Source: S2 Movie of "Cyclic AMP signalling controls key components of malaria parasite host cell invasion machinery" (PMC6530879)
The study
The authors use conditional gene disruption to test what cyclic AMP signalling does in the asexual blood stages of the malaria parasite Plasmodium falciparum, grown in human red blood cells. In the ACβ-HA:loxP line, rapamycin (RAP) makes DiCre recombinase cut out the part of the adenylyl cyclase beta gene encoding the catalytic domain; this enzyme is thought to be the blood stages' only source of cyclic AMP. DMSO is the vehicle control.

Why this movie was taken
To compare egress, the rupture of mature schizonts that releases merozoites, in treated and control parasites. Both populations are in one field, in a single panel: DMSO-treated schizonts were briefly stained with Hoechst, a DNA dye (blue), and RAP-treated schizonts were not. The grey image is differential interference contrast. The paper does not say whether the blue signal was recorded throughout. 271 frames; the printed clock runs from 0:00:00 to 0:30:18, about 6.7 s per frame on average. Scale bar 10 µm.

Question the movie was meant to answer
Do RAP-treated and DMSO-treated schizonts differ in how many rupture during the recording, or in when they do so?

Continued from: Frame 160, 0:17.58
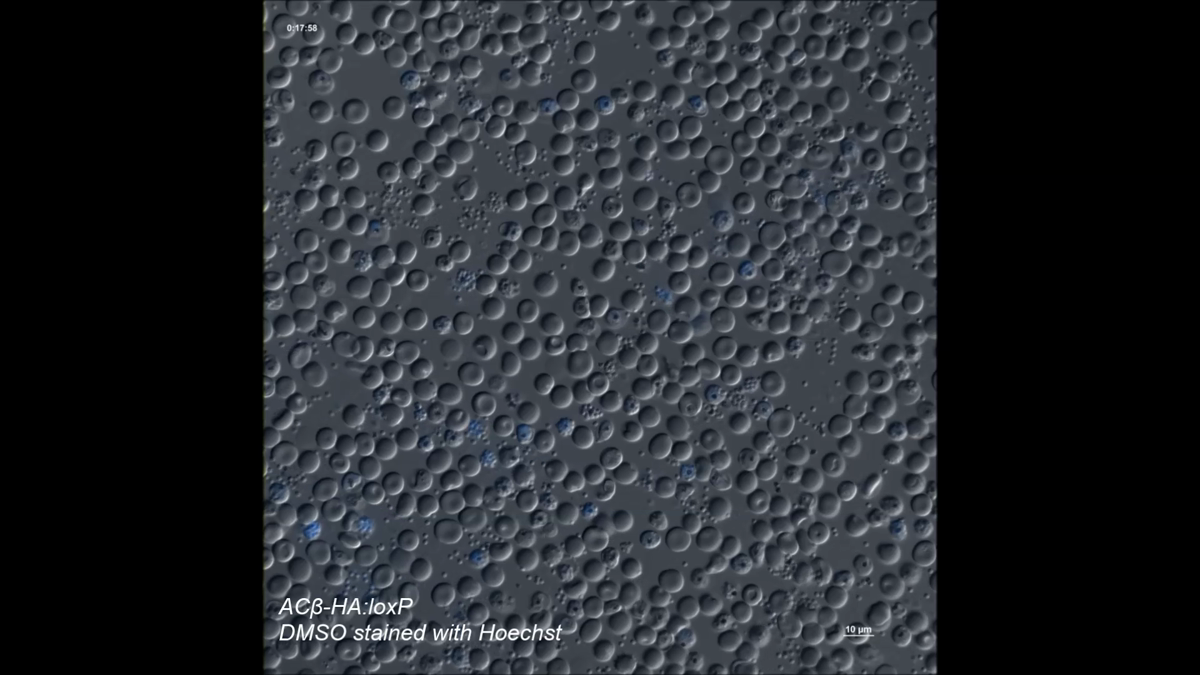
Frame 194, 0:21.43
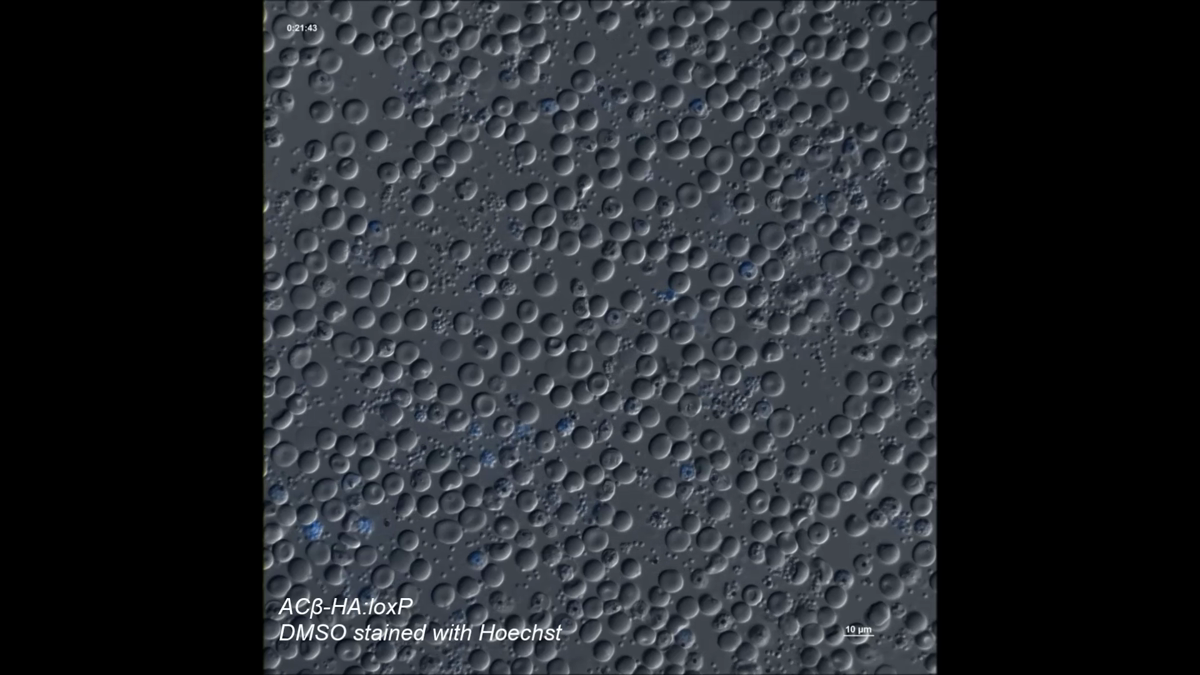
Egress now runs strongly through the controls: at least eight more Hoechst-marked schizonts open at staggered times. One at the right opens at about 18:25. Two, near the top of the field and in the lower middle, turn from compact to dispersed between about 18:28 and 19:03. Others left and right of mid-field open between about 19:03 and 19:38, and two more, in the lower middle and at the lower right, between about 21:18 and 21:43. Most lose their compact DNA mass within about 40 seconds, as expected if membrane failure is abrupt once reached. One in the upper left is slower, loosening from about 19:03 and dispersing only by 20:08, so separation can lag behind loss of the cell's outline.

Unstained, probably RAP-treated schizonts open through the same minutes: one in the upper left at about 19:15, one at the right by about 19:58, one in the lower middle at about 20:45 and one in the upper right by about 21:15. Cells of both kinds still cross the egress threshold close together in time.

Near the lower left edge, a bright control spreads only slightly late in the interval; its merozoites may be separating but still adhering. Free merozoites accumulate, but entry remains unresolved.

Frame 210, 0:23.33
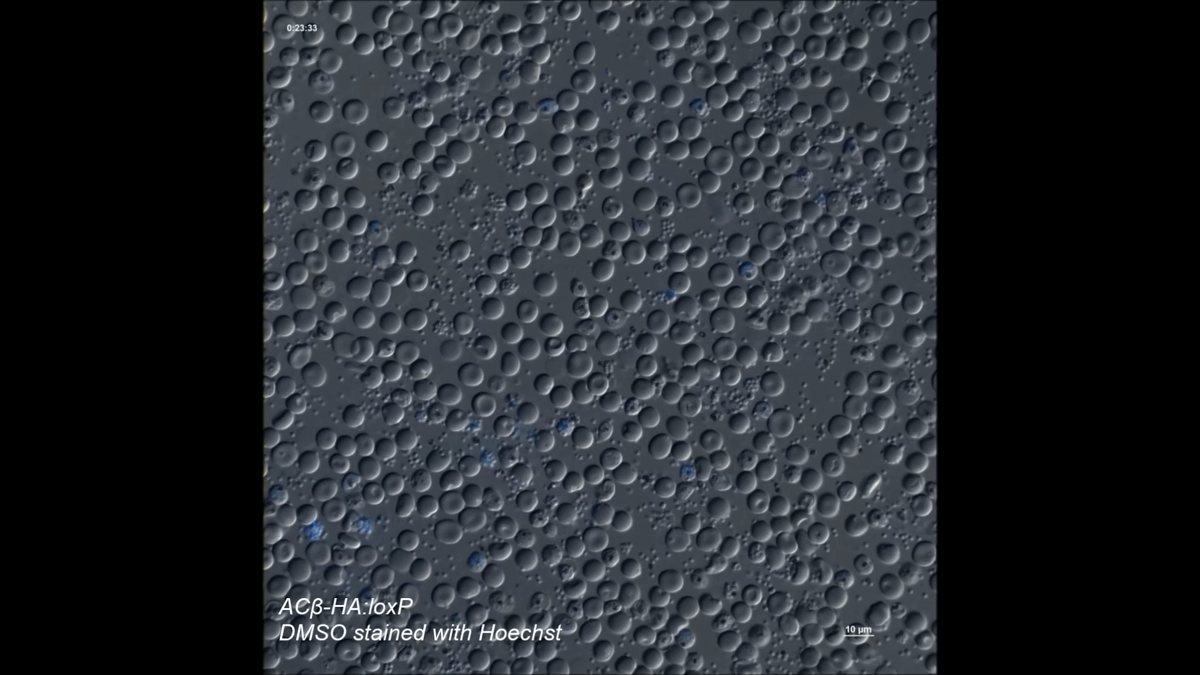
Egress continues, and the new ruptures are now mainly in unstained, probably RAP-treated schizonts: at least five open within about 35 seconds, in different parts of the field. In the crowded upper right, a compact schizont at 22:38 is a spray of granules by 22:56. In open space in the upper left, one fills a smooth round cell at 22:43, looks blurred and larger by 22:56 and is a rosette by 23:21, which fits swelling just before the membranes fail. Three more, near the top of the field, at the lower right and at the left edge, burst between about 22:53 and 23:21. Such synchrony across the field is probably chance or shared maturity, as no spread from neighbour to neighbour is visible. These cells apparently complete egress without normal cyclic AMP production, and as late as many controls.

Controls that opened earlier keep dispersing. In the lower right, faintly stained merozoites spread and are lost among unstained granules by about 22:38, and in the lower middle the DNA signal breaks into separate faint spots. Several controls remain compact, and the two bright rosettes near the lower left edge stay bunched. Below the cell-free gap, a red cell keeps a bumpy outline that fits attached merozoites or crenation, but entry is unresolved.

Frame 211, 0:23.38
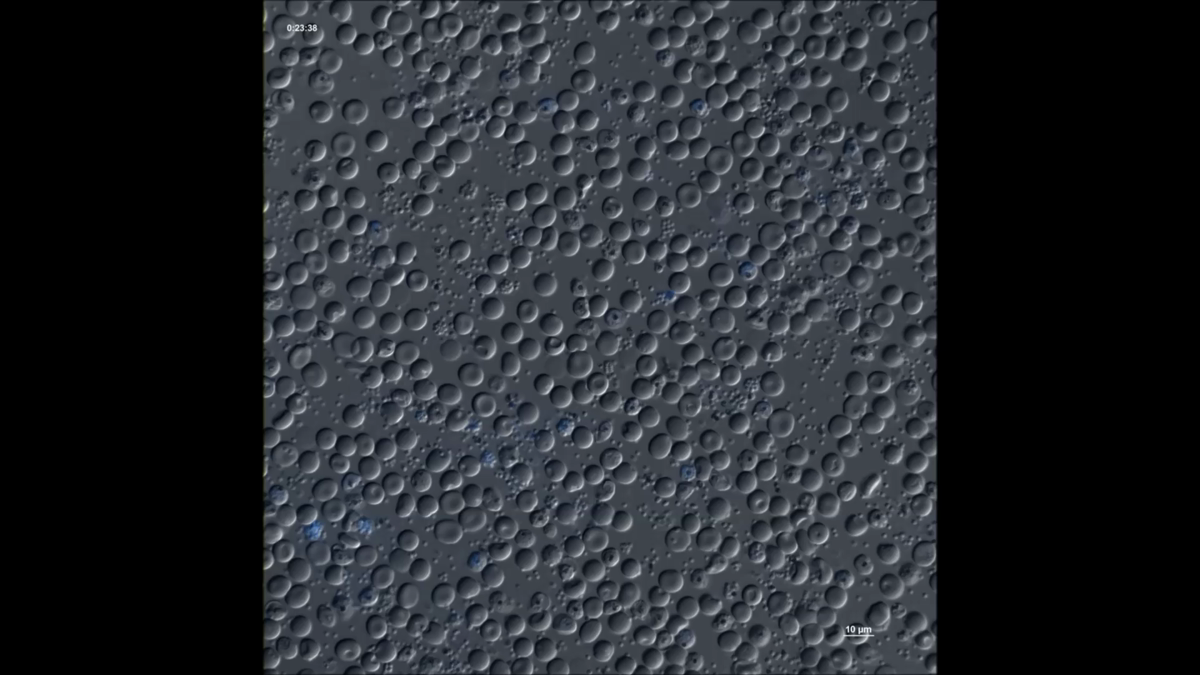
An unstained, probably RAP-treated schizont starts to open within these five seconds. In the upper mid-field, wedged between red cells, it keeps a compact outline around its dark haemozoin at 23:33, and at 23:38 it has lost that outline and become a loose clump of separate granules. One interval is enough for the change, which shows how abruptly the vacuole and red cell membranes give way once the threshold is crossed, even in a cell probably lacking ACβ activity.

No control visibly ruptures. The two bright Hoechst-marked clusters near the lower left edge keep their rosette shape, and merozoites already released nearby hardly move.

Parasites at lower left that the caption had hidden include two Hoechst-marked bodies close together, one still fairly compact within a rounded outline and the other darker and more irregular, plus a small, faintly stained group of granules that looks like released merozoites. The compact one probably is a control that has not yet opened, but the time at which the loose group ruptured cannot be read from its appearance here.

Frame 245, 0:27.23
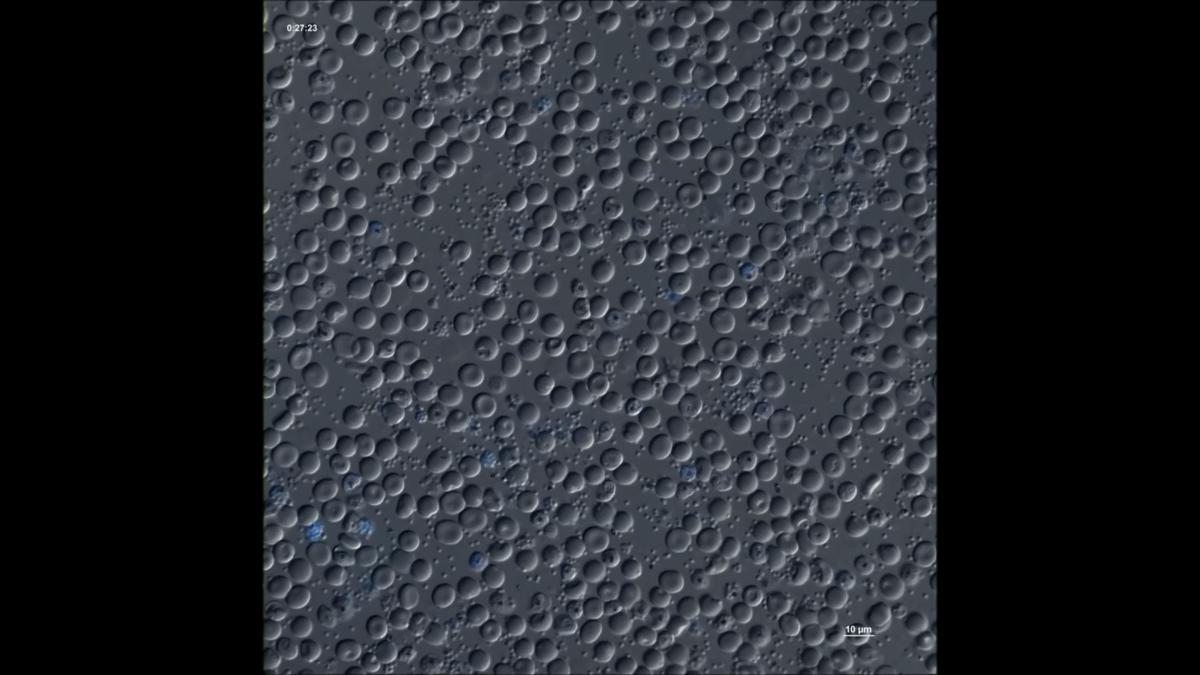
Egress continues in both populations. At least five more controls open in under four minutes. The compact lower-left control, one in the lower middle and one near the lower edge all open between about 24:38 and 25:13, the first replaced by loose, faintly stained merozoites. Two near the top follow, one dispersing between about 25:43 and 26:18 and another loosening between about 26:18 and 26:53. Each shift from compact to scattered again fits abrupt membrane failure, with the trigger reached at a different time in each cell.

At least four unstained, probably RAP-treated schizonts open alongside them: one in the lower left between 23:58 and 24:03, one right of mid-field in the upper half at about 24:50, one near the upper left corner at about 25:25 and one lower down at about 27:00. The schizont that had just begun to open in mid-field also scatters its merozoites. Late egress is therefore shared, and these times give no sign that losing cyclic AMP production either hastens or delays it.

A few compact controls persist, and the two bright rosettes still have not scattered. Merozoites touch red cells, but entry remains unresolved.

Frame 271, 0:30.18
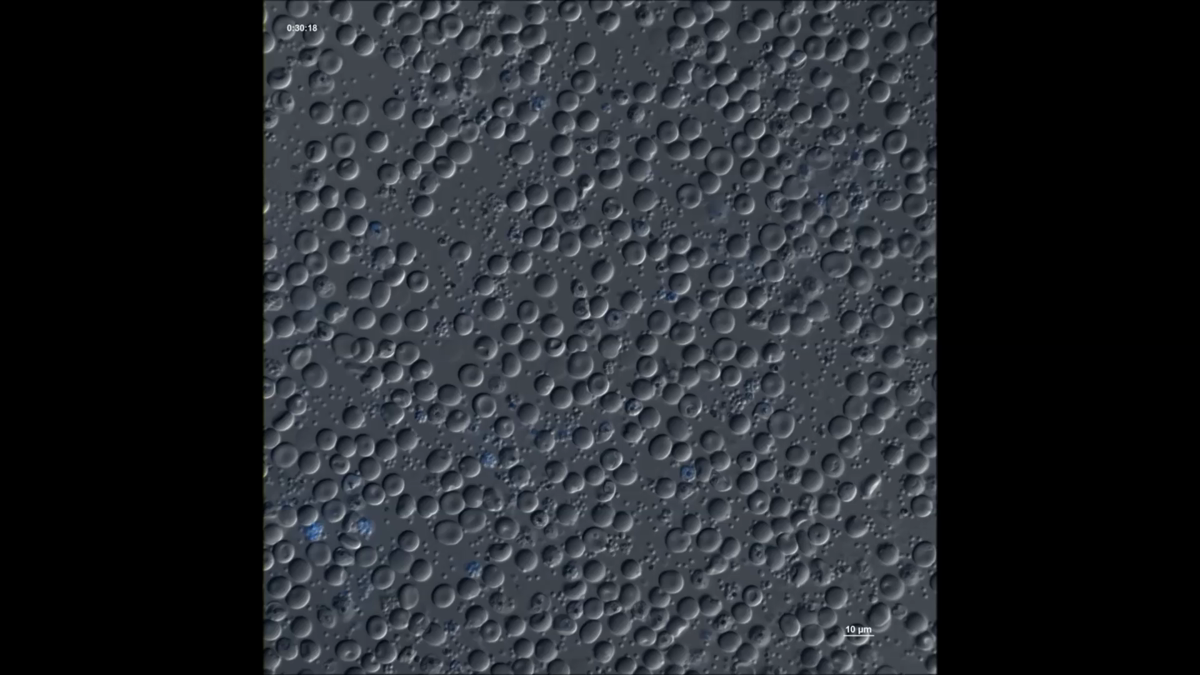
Egress continues to the end of the recording in both populations. A Hoechst-marked schizont at the left edge, above the two bright rosettes, gives way to scattered granules by about 27:58. A compact control to the right of those rosettes is intact at 27:43, drifts briefly out of focus and is a rosette by 28:13, its merozoites still close together. Another, right of mid-field, stays compact until 28:53 and has lost its concentrated DNA signal by about 29:03, fitting abrupt membrane failure. In the lower right, a faintly stained schizont bursts by 28:13, and the unstained, probably RAP-treated cell beside it follows between about 28:23 and 28:38. A second unstained schizont at the far right opens between about 29:18 and 29:36. Cells of both kinds are therefore still rupturing in the last two minutes.

A few controls never open, and the bright rosettes never scatter. More than a dozen pigment-bearing cells without clear stain also stay closed; they may be less mature parasites or late schizonts, which the image cannot separate. Overall, cells probably lacking ACβ activity rupture alongside controls, arguing against a requirement for normal cyclic AMP signalling in egress. Entry remains unresolved, so nothing here tests invasion.

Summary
Mature *P. falciparum* schizonts packed with merozoites release them when the vacuole and red cell membranes fail. In other work, cyclic GMP, PKG, calcium and SUB1 drive this; the movie shows only the outcome. For about the first seven minutes no schizont clearly ruptures, while cells settle and Hoechst-marked DMSO controls keep compact DNA. Between 7:25 and 7:50 the first sprays appear, with little or no stain and so probably mostly from RAP-treated schizonts. The first clear control opens between about 9:25 and 9:50, and by 10:29 both populations are rupturing. Individual schizonts usually go from compact to loose within seconds to tens of seconds, but at staggered times. From then until about 29:30 stained and unstained schizonts keep opening side by side, including a run of five unstained ones between about 22:40 and 23:20. By 30:18 free merozoites are spread among the red cells, a few stained rosettes are still bunched, and a few controls and a larger number of unstained infected cells remain closed. Invasion is never resolved.

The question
The movie answers largely: both populations rupture extensively and at the same times. Of about 30 clearly stained and 30 clearly unstained schizonts that I could follow to rupture, the stained ones opened between about 9:45 and 29:00 and the unstained ones between about 8:00 and 29:30, and the middle of each set fell near 19 to 20 minutes. The very earliest ruptures were unstained, but so were some of the last, so parasites lacking ACβ's catalytic domain show no egress block and no detectable delay. This agrees with other work in which loss of the PKA catalytic subunit spared egress but blocked invasion (PMC6786871). The proportion that ruptures is less certain. Most clearly stained schizonts opened, but more than a dozen unstained infected cells did not, and these may be less mature. Faintly stained cells cannot be assigned, dye or light could affect controls, and excision in individual unstained cells is assumed. Staging each cell and swapping the dye would settle smaller differences.

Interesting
1. Two bright Hoechst-marked rosettes near the lower left edge stay bunched from early on to 30:18, and a nearby control becomes a similar rosette at about 28:13. Another in the lower left loses its outline by 10:29 yet never scatters. Merozoites may be trapped by unbroken membrane, stuck together, or damaged by dye and light. I am confident of the bunching, not the cause. Membrane dyes and varied Hoechst or light dose would test it.

2. Neighbouring schizonts often open minutes apart, even of the same kind, and each opens quickly; the five unstained ruptures near 23:00 lay far apart. Timing is probably set inside each parasite, perhaps by maturity, rather than by a spreading signal. Confidence is moderate. Mapping rupture times against position, with a calcium reporter, would test it.

3. Many merozoites remain outside red cells minutes after release, and a few red cells look bumpy. Some parasites may fail to invade, possibly those lacking cyclic AMP, but shed stain hides their origin and inefficient invasion would look the same. Confidence is low from this movie alone. Separately imaged, stably labelled populations, scored for attachment, deformation and entry, would test it.

